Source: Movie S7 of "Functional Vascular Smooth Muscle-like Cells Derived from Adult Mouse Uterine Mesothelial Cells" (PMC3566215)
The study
The authors detach mesothelial cells from the surface of adult mouse uterine cords with trypsin, culture them in a smooth muscle differentiation medium (serum, EGF, hydrocortisone), and test which smooth muscle markers and functions, if any, they acquire.

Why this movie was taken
It is one of a set testing endothelin-1 with receptor blockers. Cells cultured 15 days in the medium were aggregated into spheroids (about 200–300 µm), pooled, and left 24 h to spread partially into a multilayered culture. This culture was preincubated with 1 µM BQ-788, an endothelin ET-B receptor antagonist (label in the first frame), then given 50 nM endothelin-1; companion movies use the ET-A antagonist BQ-123 alone or both blockers. Phase contrast, single panel, no fluorescent marker. By the methods, one image every 20 s for 20 min at about 37°C, with the agonist added after 5 min. Printed clock 0 to 19 min; scale bar 200 µm.

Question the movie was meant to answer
With ET-B receptors blocked, does the culture change shape or move after endothelin-1 is added, and if so when, where and how much?

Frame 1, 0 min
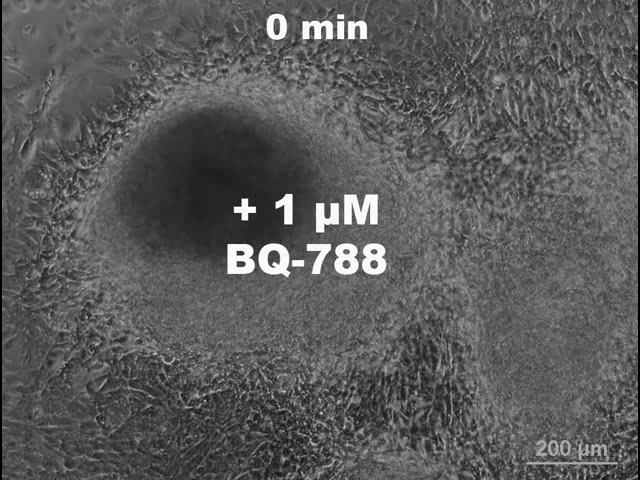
These mesothelial cells from the uterine cord have spent 15 days in a smooth muscle differentiation medium, and the test is whether they have gained a muscle-like ability to contract to endothelin-1. In smooth muscle, endothelin-1 generally acts through Gq-coupled receptors, often mainly ET-A: calcium release activates myosin light chain kinase, Rho kinase restrains the phosphatase, and actomyosin shortens. ET-B can also contract some muscle. With BQ-788 occupying ET-B, any response should depend mostly on ET-A, though 1 µM may also touch ET-A slightly.

The culture is now in its resting state, since by the methods the agonist comes only at about 5 min. A spheroid has partly spread: its remaining core is still thick enough to block light, roughly 400 µm across, so probably enlarged by flattening or fusion. Around it lies a multilayered apron, then a fringe of separately visible, elongated cells on the substrate. A second thick mound lies beside it, and the cells in the gap between them are aligned, which may mean they are under tension between the two.

If the cells contract together, the core and apron should draw inward and pull on the attached fringe. One frame cannot show resting tone or drift, so the minutes before agonist serve as the baseline.

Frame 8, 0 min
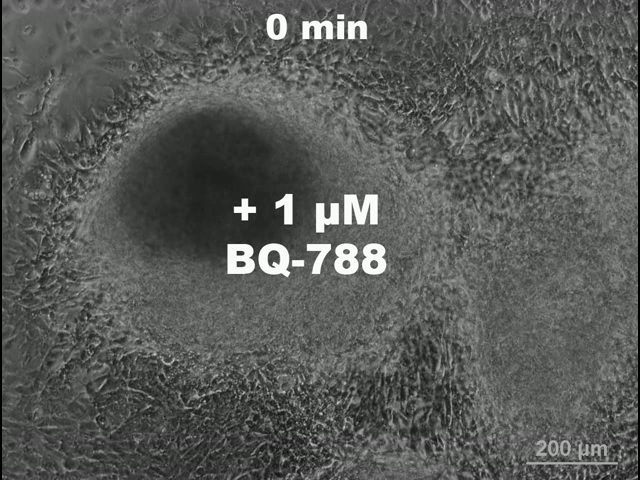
The culture holds still: the core keeps its outline, the apron its edge, and the elongated cells of the fringe and of the gap between the two mounds stay in place. The slight gain in texture over the core comes from video compression, not from the tissue.

The clock still reads 0 min, but this is about the third image of the series, so roughly 40 s have passed. Cells move relative to one another by less than about half a micrometre, so there is no twitch or fast recoil at the outset with BQ-788 present. This cannot exclude slow spreading or steady resting tone, since cells pulling against firm adhesions at constant force would look just as still. Nor does it test the ET-A route, because endothelin-1 has yet to be added. The coming minutes before the agonist will make a more useful baseline.

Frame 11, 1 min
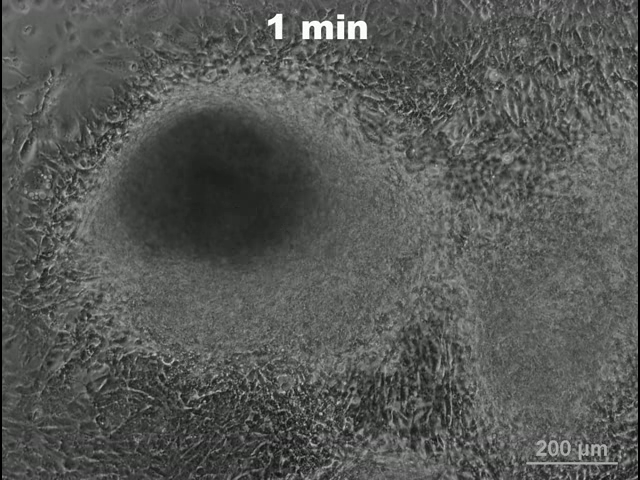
The culture is still at rest about a minute into the recording, with BQ-788 present and, by the methods, no endothelin-1 yet. The core, apron edge and individual fringe cells, including the aligned cells between the two mounds, keep their positions, so the cells show no spontaneous contraction wave or visible spreading over this minute. Steady actomyosin tension balanced by adhesion remains possible.

With the label gone, the whole core can be seen: about 440 by 340 µm, fading gradually into the apron, which suggests that tissue thickness falls off smoothly from mound to sheet. The core sits off-centre, with a narrow apron on its outer side and a much broader one toward the second mound and the aligned cells. Uneven spreading, or fusion of neighbouring spheroids, could have produced this. If the layers contract together later, the broad, thinner side may have more room to shorten, but that is a guess.

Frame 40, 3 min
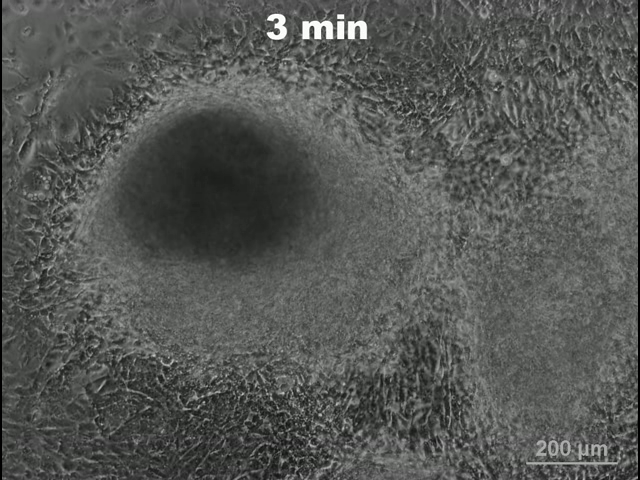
The culture stays at rest through 3 min, still before the expected endothelin-1 addition. The core keeps its size and outline, and the cells at the apron edge facing the second mound hold the same spacing, as do the aligned cells in the gap. The whole field slides by about 3 µm between 1 and 3 min, but every cell goes with it, so this is the dish or stage and not the tissue. The layers are neither shortening nor spreading measurably, and BQ-788 alone causes no visible relaxation or contraction.

This makes the baseline more useful. Uterine smooth muscle often contracts spontaneously in slow cycles lasting a minute or so, and no such rhythm appears here. At one image every 20 s, a brief twitch that fully relaxed could be missed, but a sustained pull could not unless it was very small. Resting tension balanced by adhesion remains possible. After about 5 min, a contraction should show as cells converging, with distant cells left behind; a common slide of all cells would mean nothing.

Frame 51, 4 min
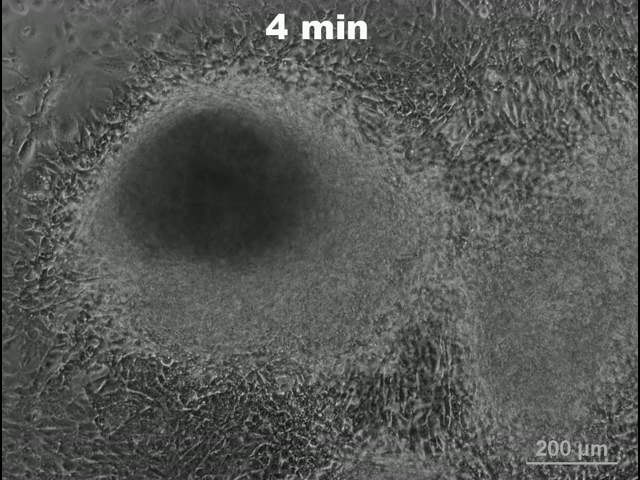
The culture remains at rest through 4 min, the last stretch before endothelin-1 is expected. The core keeps its outline, and the fringe cells along its narrow outer side hold their places and shapes, so about four minutes under BQ-788 have produced no measurable shortening, spreading or rhythm.

On that narrow side, the apron shows fine streaks that curve around the core, probably elongated cells or cell bundles lying along its rim. Such an arrangement often forms where tissue is under circumferential tension, but it could also simply reflect how cells wrapped the spheroid before it spread. If these cells contain enough actomyosin and respond through ET-A, their shortening could tighten the rim around the core as well as pull on the fringe; this is a guess about geometry, since nothing has moved yet.

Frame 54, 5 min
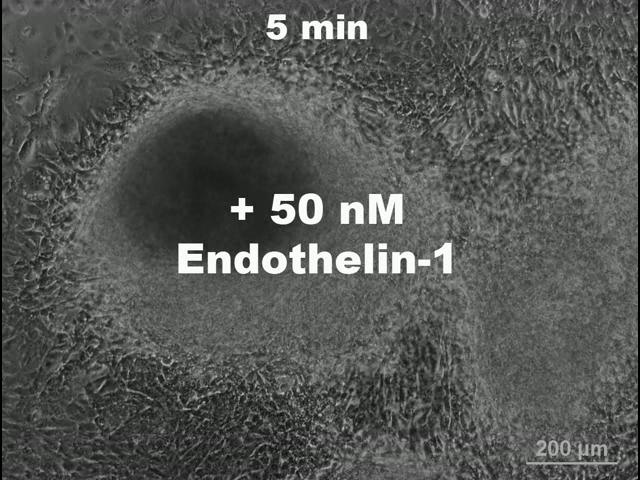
Endothelin-1 (50 nM) is now being added to a culture that has not yet reacted. The visible part of the core's outline, the curved streaks along its narrow side, the fringe cells and the aligned cells between the mounds are all where they were at 4 min. The label hides the lower core and part of the broad apron, so a small change there could be missed.

The lack of movement is useful in itself: the culture has not shifted or lost focus, so there is no sign so far that adding fluid disturbed it. It does not yet argue against an ET-A response. The peptide must mix through the medium and penetrate the layers, and the cells must then raise calcium, phosphorylate myosin and overcome their adhesions. In smooth muscle, this usually takes seconds to a few minutes. The thin fringe and outer layers should meet the peptide first, and the deep core probably last.

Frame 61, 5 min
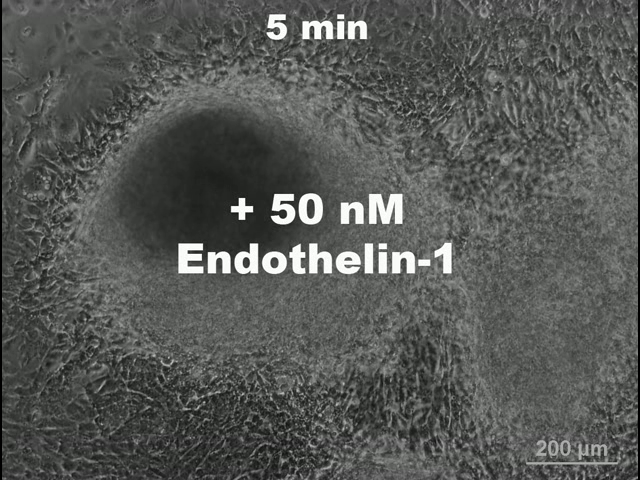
The culture shows no clear response yet: the cells on the side of the second mound, including the spindle-shaped ones at its margin and the rounded cell lying over the layers, keep their positions and shapes, and the visible part of the core and its rim is unchanged.

The clock still reads 5 min and the label is still up, but new images have been taken under it, so about 40 s have passed since the label appeared. Around the mound, cells have moved inward by no more than about 0.1 µm, hardly above the scatter before the agonist. Nor has the field jumped or lost focus, so adding fluid, if it has already happened, has not disturbed the layers. A delay of this length says little about ET-A: the peptide must reach the cells, and myosin force must build against the adhesions before anything moves. The stillness therefore cannot yet count as evidence that blocking ET-B has abolished the response.

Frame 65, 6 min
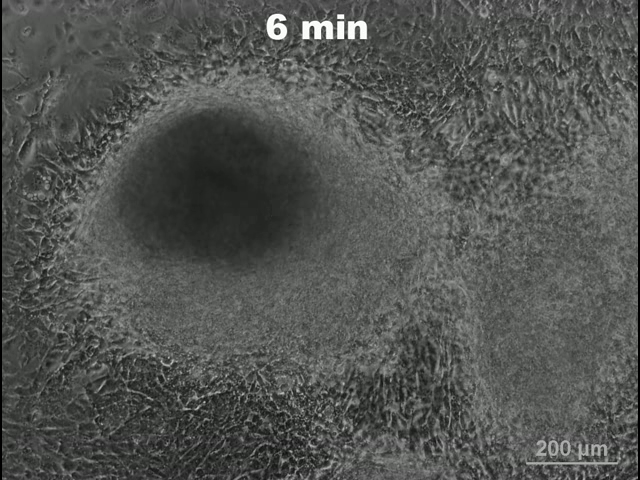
The culture is just beginning to contract at 6 min, about a minute after the nominal endothelin-1 addition, although the change is too small to see by eye. Cells in the fringe beside the narrow apron, on the culture's outer flank and on the side of the second mound have each moved inward by about 0.3–0.4 µm, several times the scatter before the agonist, while distant cells stay put. The fringe of the broad apron has not moved. With the label gone, the core still measures about 440 by 350 µm, the same within the uncertainty of its blurred edge.

Convergence from several sides is what the layers would do if their actomyosin began to shorten, and a slide of the dish would not produce it. The timing suits an agonist that has mixed in and reached the outer cells, probably acting through ET-A since ET-B is blocked. The movement is still so slight that its persistence must be shown before it can be called a contraction with confidence.

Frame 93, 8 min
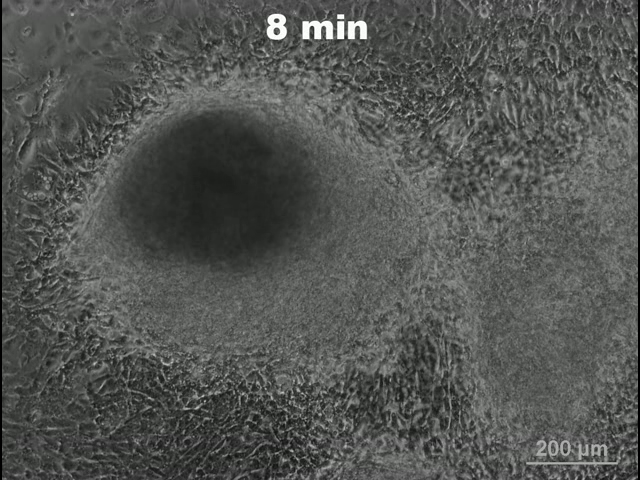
The culture is now contracting, about two to three minutes after the nominal endothelin-1 addition. Fringe cells beside the narrow apron and along the outer flank have been drawn about 5–6 µm toward the mound, at roughly 2 µm per minute since 6 min, while flat cells farther out stay put. The broad apron's fringe has moved only about 1 µm, also inward. Beside the second mound, the spindle-shaped cells and the rounded cell have been drawn 2–4 µm toward the thick layers, so the pull spans both mounds.

The core's rim beneath the narrow apron moves inward too, but the opposite rim moves outward, so the core is being carried toward the broad apron and is not shrinking. The shortening is therefore in the layers around it. Movement inward from several sides, with distant cells fixed, fits actomyosin shortening through ET-A while ET-B is blocked, and neither drift of the dish nor a focus change would produce it. The aligned cells in the gap between the mounds move by only about 1 µm. There is no twitch: the pull builds steadily.

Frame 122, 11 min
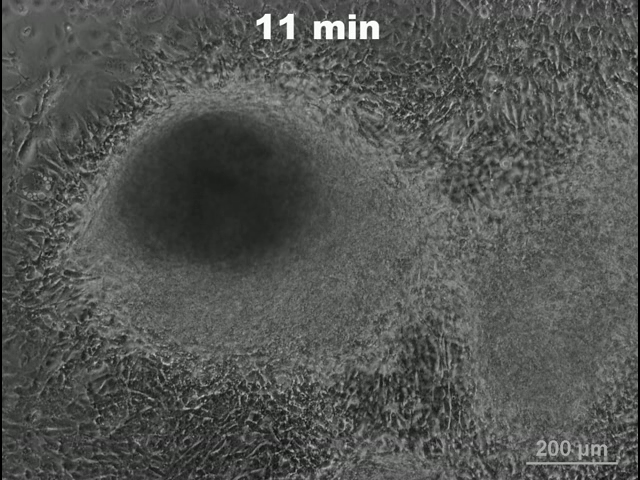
The culture keeps contracting about six minutes after the nominal endothelin-1 addition, but more slowly: the fringe beside the narrow apron and along the outer flank is now about 9 µm inward of its starting place, moving at little over 1 µm per minute. The broad apron's fringe has come in by about 2 µm. The core keeps its size and travels with the narrow side toward the broad apron, so the softer, thinner layers take up the shortening while the thick core is carried along.

The attached fringe is under load. On the outer flank its far cells stay fixed while the inner ones are pulled in, and the cells between become more drawn out, without visible tearing. The spindle-shaped and rounded cells beside the second mound have moved about 4–8 µm toward the thick layers. A gradual, sustained pull of this kind fits actomyosin tightening through ET-A, perhaps maintained by Rho kinase, with ET-B blocked, though this movie alone cannot identify the receptor.

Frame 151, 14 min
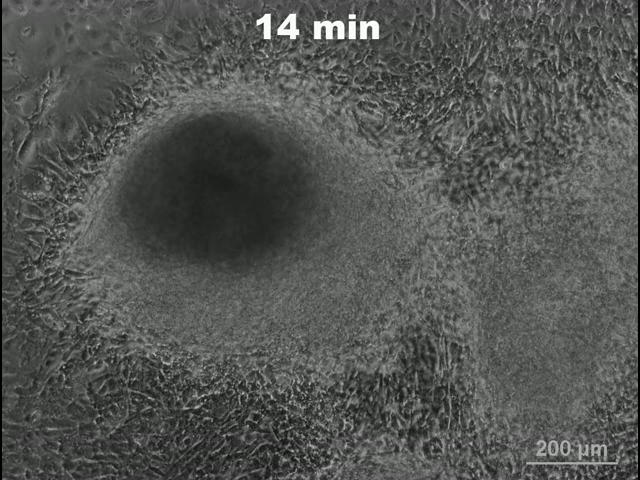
The contraction continues steadily about nine minutes after the nominal endothelin-1 addition, with no relaxation and no faster phase. The fringe beside the narrow apron and along the outer flank has now been pulled about 12 µm inward, advancing at about 1 µm per minute, and the broad apron's fringe 2–3 µm. The core's narrow-side rim follows, while the opposite rim sits farther out than at the start: the core moves as a block into the broad apron, which shortens between the core and its own attached edge.

The pull reaches attached cells. The spindle-shaped cells beside the second mound have moved about 6–8 µm toward the thick layers, and the rounded cell about 11 µm, while flat cells away from the mound have hardly moved. Fringe cells on the outer flank look thinner and more drawn out, as expected if their far ends remain anchored. The asymmetry may mean that the broad side is better anchored, or that the narrow-side layers pull harder. Sustained ET-A signalling is the likely drive with ET-B blocked.

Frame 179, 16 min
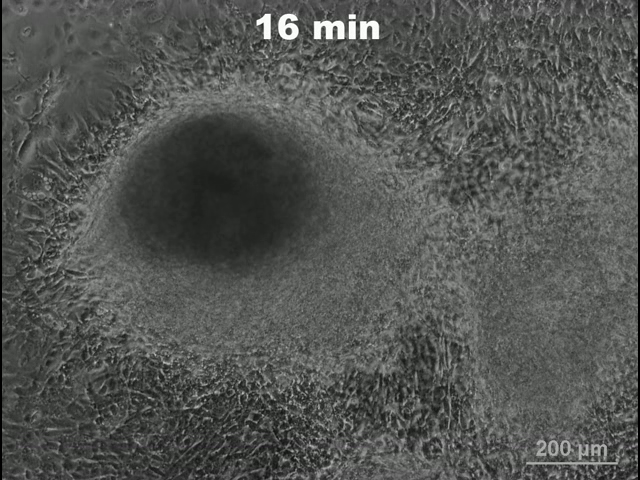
The culture is still contracting at 16 min, about eleven minutes after the nominal endothelin-1 addition. Since 14 min the fringe beside the narrow apron and along the outer flank has moved roughly another 2–3 µm, for a total of about 15 µm, so the pull has not stopped or reached balance with the adhesions. The core's narrow-side rim also moves a further couple of micrometres inward. The core still measures roughly 440 by 350 µm: it is displaced toward the broad apron, not compressed.

The force is sustained, with no recoil of the kind expected if tension were released. In smooth muscle, calcium usually peaks early, and Rho kinase can then keep myosin phosphorylated, which would suit a pull that lasts this long; the movie cannot show which operates here. Passive settling of the core is a poor explanation, since it would not draw in attached cells well outside the core, including the spindle-shaped ones beside the second mound. With ET-B blocked, the layers therefore remain able to contract.

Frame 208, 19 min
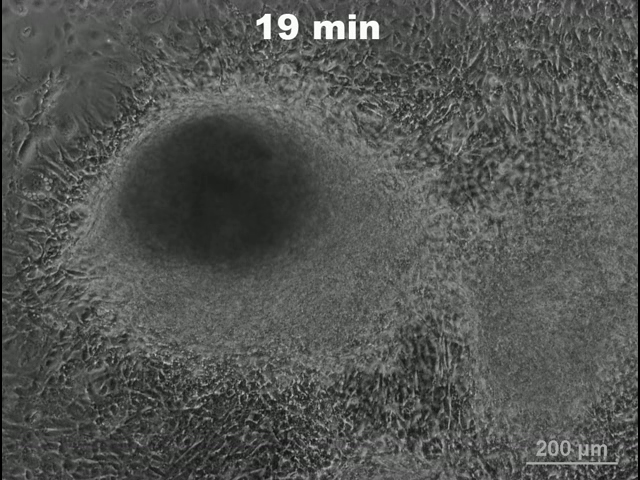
The culture ends the recording clearly contracted and still tightening, about 14 minutes after the nominal endothelin-1 addition. The fringe beside the narrow apron and along the outer flank has been drawn in by about 18 µm, the broad apron's fringe by 2–4 µm, and the most recent rate is still about 1 µm per minute. The core has been carried about 10 µm toward the broad apron without shrinking. The spindle-shaped cells beside the second mound have moved about 8–10 µm and the rounded cell about 16 µm toward the thick layers, while the aligned cells in the gap have shifted only about 2 µm.

With ET-B blocked, endothelin-1 is thus followed by a slow, sustained contraction that began near 6 min, ran fastest until about 8 min, and shows no twitch, rhythm, relaxation or visible detachment. ET-A is the likely route, since BQ-788 leaves it largely free. Forces held by adhesions do not appear as movement, so the true rise in tension may be larger than the displacement suggests.

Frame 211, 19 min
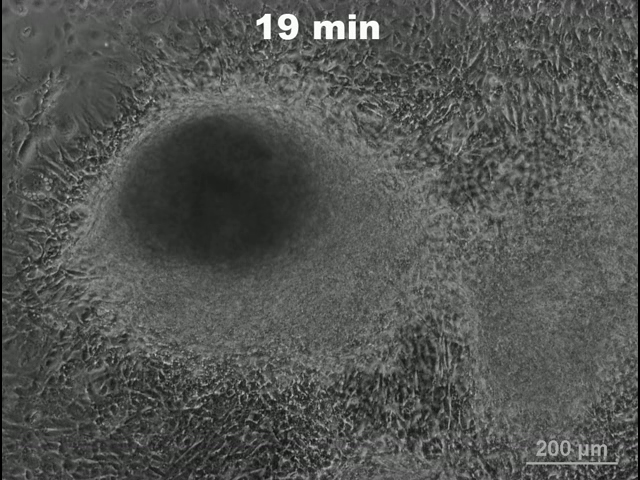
The culture stays contracted in these last images. The core, the spindle-shaped cells and the thicker layers at the second mound's margin stay in register, with no relaxation, recoil or detachment. Only about 20 s separate this image from the last, and at the current rate the fringe would move no more than about 0.3 µm in that time, so the apparent stillness does not mean that the contraction has stopped.

The conclusion is that with ET-B blocked, endothelin-1 is followed within about a minute by contraction of the layers, which lasts at least until the recording ends some 14 minutes after the addition. The response does not need free ET-B receptors, which points to ET-A, perhaps through calcium early and Rho kinase later. Endothelin-1 alone and the ET-A-blocked cultures are needed to say how much of the full response ET-A carries.

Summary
Uterine mesothelial cells, cultured towards smooth muscle, form two thick mounds with a shared multilayered sheet and an attached fringe. From 0 to 5 min, with BQ-788 alone, cells do not move relative to one another; the whole field only slides by about 3 µm together. Within about a minute of the nominal endothelin-1 addition the layers begin to contract. Fringe cells beside the narrow apron and along the outer flank are drawn inward about 0.3 µm by 6 min, 5–6 µm by 8 min, 12 µm by 14 min and 18 µm by 19 min, fastest at first (about 2 µm per minute) and still about 1 µm per minute at the end.

The broad apron's fringe comes in only 2–4 µm. The core keeps its size and is carried about 10 µm toward the broad apron, which shortens. Cells beside the second mound are pulled about 8–16 µm toward the thick layers, while the aligned gap cells shift only about 2 µm. Flat cells away from the mound hardly move. No twitch, rhythm, relaxation or visible detachment occurs.

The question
Yes. With ET-B blocked, the culture contracts after endothelin-1, from about 6 min until the end, mainly from its narrow side and outer flank. Convergence from several sides with distant cells fixed is not dish drift, and settling or focus change explains it poorly. The companion movies support this: endothelin-1 alone starts as early and moves the most mobile cells about as far (about 21 µm, against 17 µm here); with both receptors blocked, cells stay within 1 µm of one another; with ET-A alone blocked, movement is delayed to about 8–10 min and smaller (about 6 µm). Each is a single culture of different shape. ET-A therefore probably carries the prompt response, with ET-B adding little that is needed here. In human uterine artery, where both receptors mediate contraction, 1 µM BQ-123 but not BQ-788 alone significantly raised the endothelin-1 EC50, and neither changed resting tone (PMC3027698).

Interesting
First, the core is displaced without shrinking. The surrounding layers probably shorten and carry it, held by firmer anchorage on the broad side. Confidence in the displacement is high, in the cause low. Traction-force microscopy with confocal stacks would show where force is made and resisted.

Second, outer-flank fringe cells become drawn out between fixed far ends and moving inner ends, so they are probably stretched passively by the layers. Confidence is moderate. Sparse membrane labelling would measure their length, and laser cutting would reveal tension through recoil.

Third, the pull starts promptly, slows, but never relaxes. Early calcium and later Rho kinase could explain this; confidence in the time course is high, in the mechanism low. Calcium imaging and Rho-kinase inhibition would test it. The slow, late response under ET-A block could be ET-B signalling, or endothelin-1 partly overcoming BQ-123; a selective ET-B agonist and a higher BQ-123 dose would separate them. Smooth muscle cells grown as spheroids raise ET-A expression (PMC9818396), so receptor levels should be measured in these aggregates.

